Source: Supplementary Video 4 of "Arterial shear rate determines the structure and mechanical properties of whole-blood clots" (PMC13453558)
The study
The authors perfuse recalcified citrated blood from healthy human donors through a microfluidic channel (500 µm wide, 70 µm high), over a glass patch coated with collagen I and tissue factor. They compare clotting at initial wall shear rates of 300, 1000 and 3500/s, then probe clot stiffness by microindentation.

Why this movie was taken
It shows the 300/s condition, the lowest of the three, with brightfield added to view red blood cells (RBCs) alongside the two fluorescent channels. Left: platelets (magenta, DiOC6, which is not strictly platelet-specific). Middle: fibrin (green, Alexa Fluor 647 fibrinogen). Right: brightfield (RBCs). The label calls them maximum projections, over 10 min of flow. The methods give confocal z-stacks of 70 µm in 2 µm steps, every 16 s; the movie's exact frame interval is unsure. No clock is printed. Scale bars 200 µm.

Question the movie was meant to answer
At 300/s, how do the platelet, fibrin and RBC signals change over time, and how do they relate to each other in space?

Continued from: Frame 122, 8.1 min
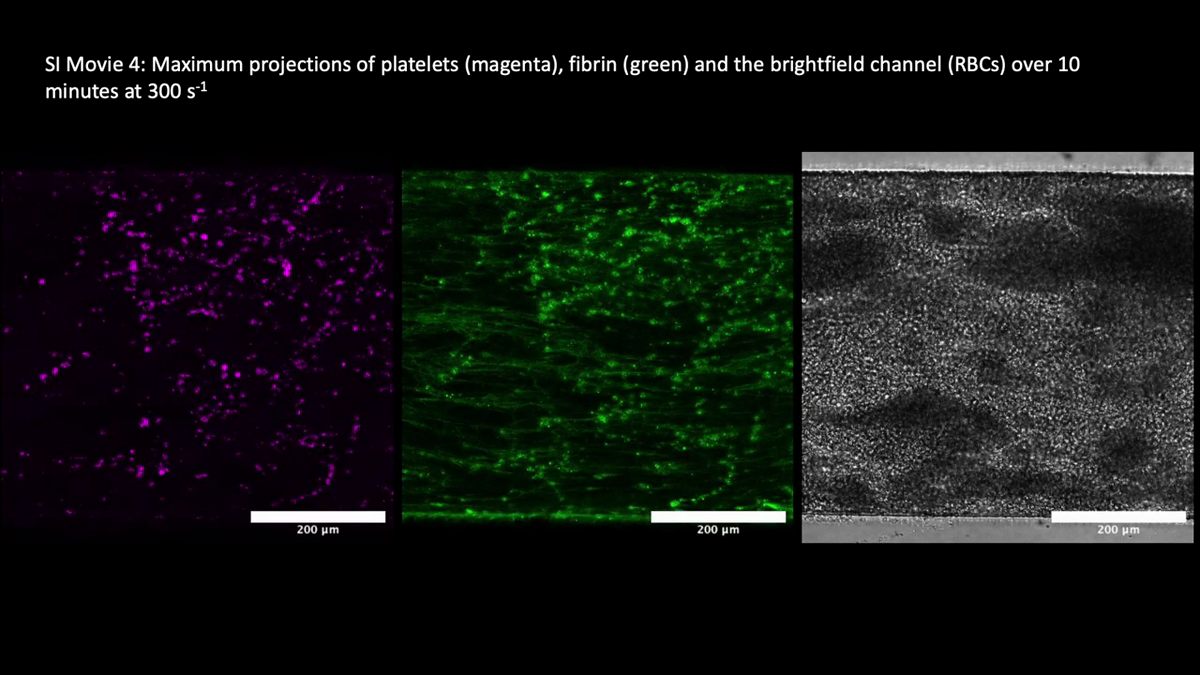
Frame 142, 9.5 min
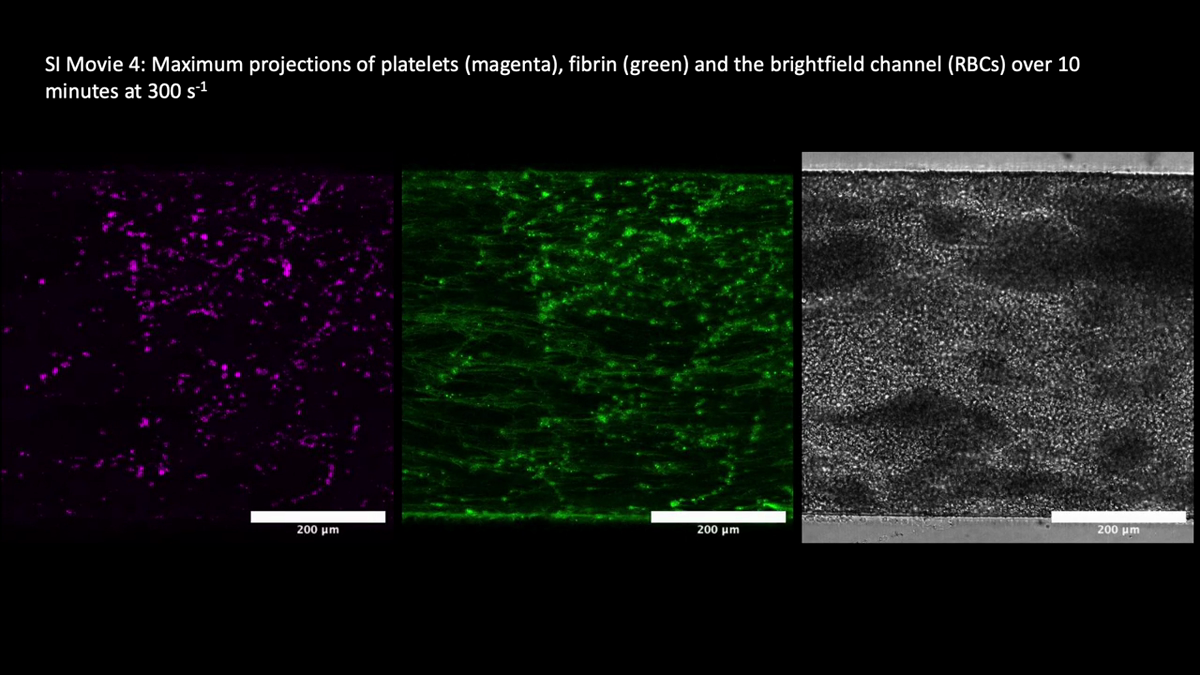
The clot shows no further change. Platelets keep the same aggregates and rows, fibrin keeps the same flow-aligned fibres and bright spots, and the RBC grain and dark islands match down to fine texture.

All three signals are probably one final stack held on screen, as at the start. A living clot held by fibrin could keep its layout, but some RBC jostling, fibrin brightening or platelet contraction would be expected over more than a minute, and mid-channel RBC grain was still changing between stacks just before. The stillness here is therefore not evidence of RBC arrest. The evidence remains the grain that repeated across changing stacks, mainly beside the walls. This interval cannot show a growth plateau, full occlusion or clot retraction.

The supported order at 300/s is platelet capture, then fibrin at one wall and on platelets, then a probable slowing of flow, then fibrin fibres well beyond the platelets, and last RBC retention spreading from the side walls, with little relation to local platelet density.

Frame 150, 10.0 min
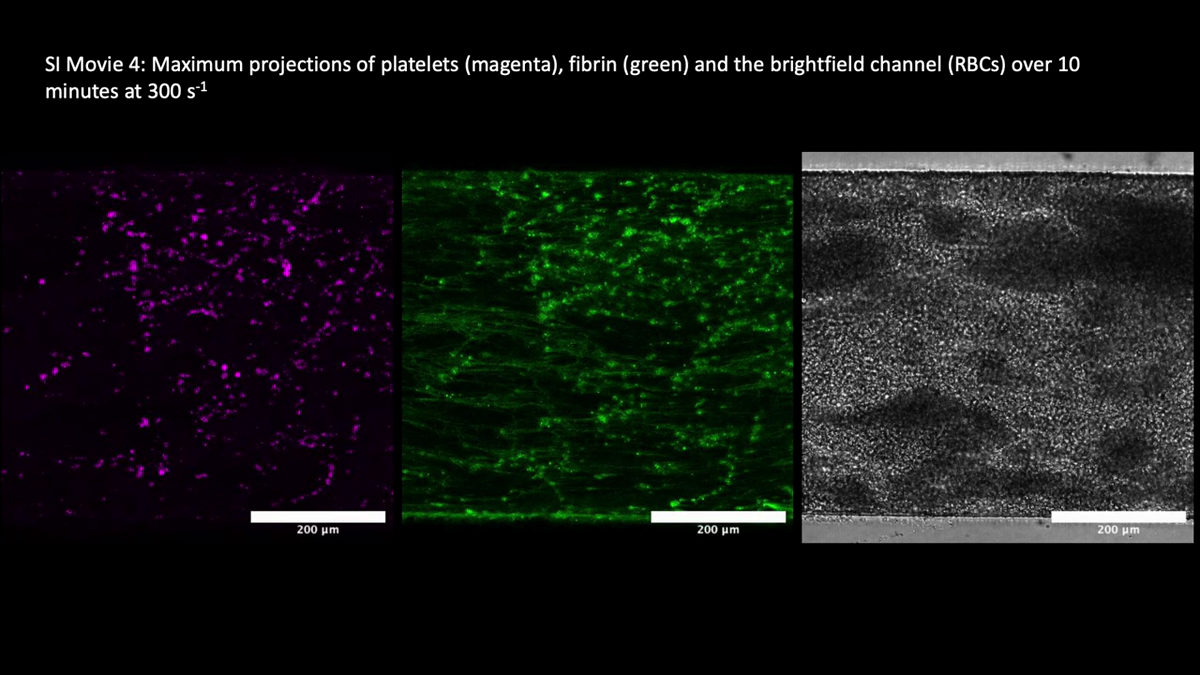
The clot again shows no change: platelets keep the same aggregates and rows, fibrin keeps its flow-aligned fibres and bright spots, and the RBC grain and dark islands match in fine detail. This is most likely the same final stack still held on screen, so it adds no evidence for RBC arrest, a growth plateau or clot retraction.

The holds at both ends also affect timing. Only 19 distinct stacks are shown; if they span the full 10 min of flow, they are about half a minute apart and the labelled times are not true flow times. My earlier descriptions of abrupt steps and a fibrin burst mean changes between one stack and the next, so each could have taken up to that long.

The order does not depend on that clock. At 300/s, platelets adhere first, fibrin forms at a wall and around platelets, flow probably slows, fibrin fibres then spread well beyond the platelets, and RBCs are retained last and most clearly beside the side walls. The fibrin mesh is the likeliest cause, although direct RBC–fibrin contact is not resolved here.

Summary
Collagen captures and activates platelets from flowing blood, while tissue factor starts thrombin generation, which turns fibrinogen into fibrin. Times are movie labels, not true flow times: single stacks are held until 2.2 min and from 7.9 min, and only 19 distinct stacks are shown, about half a minute apart if they span 10 min.

The first platelets (0.0 min) did not persist and were probably passing. By 3.2 min others had adhered stably, and by 5.2 min they formed aggregates and oblique rows, dense in one region and sparse at one end. Fibrin(ogen) spots appeared among the platelets and a line formed along a platelet-poor side wall (4.6–5.2 min). Just after 5.2 min the RBC grain, until then drawn out across the channel, became coarse and round everywhere, and one labelled object crossed the field slowly enough to be imaged repeatedly; flow had probably dropped sharply. Flow-aligned fibres then spread across the channel (5.6 min) and bundled (6.8 min), consistent with thrombin feedback and reduced washout, neither measured here. From 6.8 to 7.9 min the RBC grain began to repeat between stacks, first beside the walls, so RBCs were being retained. Platelet area peaked near 5.4 min and then fell by about a quarter, while about nine in ten of the peak spots remained in place, dimmer, and few were added. Dye fading or compaction explains this better than detachment; light absorption by RBCs finds little support, since dimming does not follow the dark areas.

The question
The movie answers this partly. The order is clear: stable platelets (3.2 min), fibrin spots and the wall line (5.2 min), change in RBC grain (just after), mid-channel fibres (5.6 min), then repeating RBC grain (6.8–7.9 min). Bright fibrin spots lie mainly among dense platelets, but fibres also cross the platelet-sparse end and fibrin lines a platelet-poor wall, so the overlap is incomplete. RBC retention is clearest in strips along both side walls and weak in mid-channel, and follows neither local platelet nor local fibrin density. Projections hide whether the three components meet at the same depth. Flow was not measured, and true timing, a plateau and full occlusion remain unanswered.

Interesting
1. Fibrin takes two forms at 7.9 min: spots among dense platelets and long fibres where platelets are sparse. Platelets may concentrate thrombin and bind fibrin(ogen), while free fibres align with flow, as in normal blood at 100/s (PMC3827262). The pattern is clear; the cause is uncertain. Test with an αIIbβ3 blocker, a fibrin-specific antibody and altered coating patterns.

2. Fibrin lines one side wall before the mid-channel fibres form (5.2 min), without a matching platelet band. Slow corner flow may retain thrombin and monomer. I am fairly confident of the order and moderately of the cause; uneven coating or adsorption could contribute. Test with a thrombin inhibitor, rounded channels and tissue factor kept away from the walls.

3. RBCs seem to slow across the whole channel before fibrin fills it, so flow loss may promote the burst rather than only result from it. The companion 1000/s movie shows a similar grain change while fibrin is filling the channel. I am fairly confident of the slowing and unsure of its cause. Test by recording flow rate and pressure, and by repeating at fixed flow.

4. Dark islands with fixed edges interrupt the RBC grain at 7.9 min. Their grain repeats more than the surroundings, which favours packed RBCs or an optical effect over residual flow paths. My confidence is moderate to low, and one island overlaps an area dark since 0.0 min. Test with labelled RBCs, fast imaging and flow tracers.

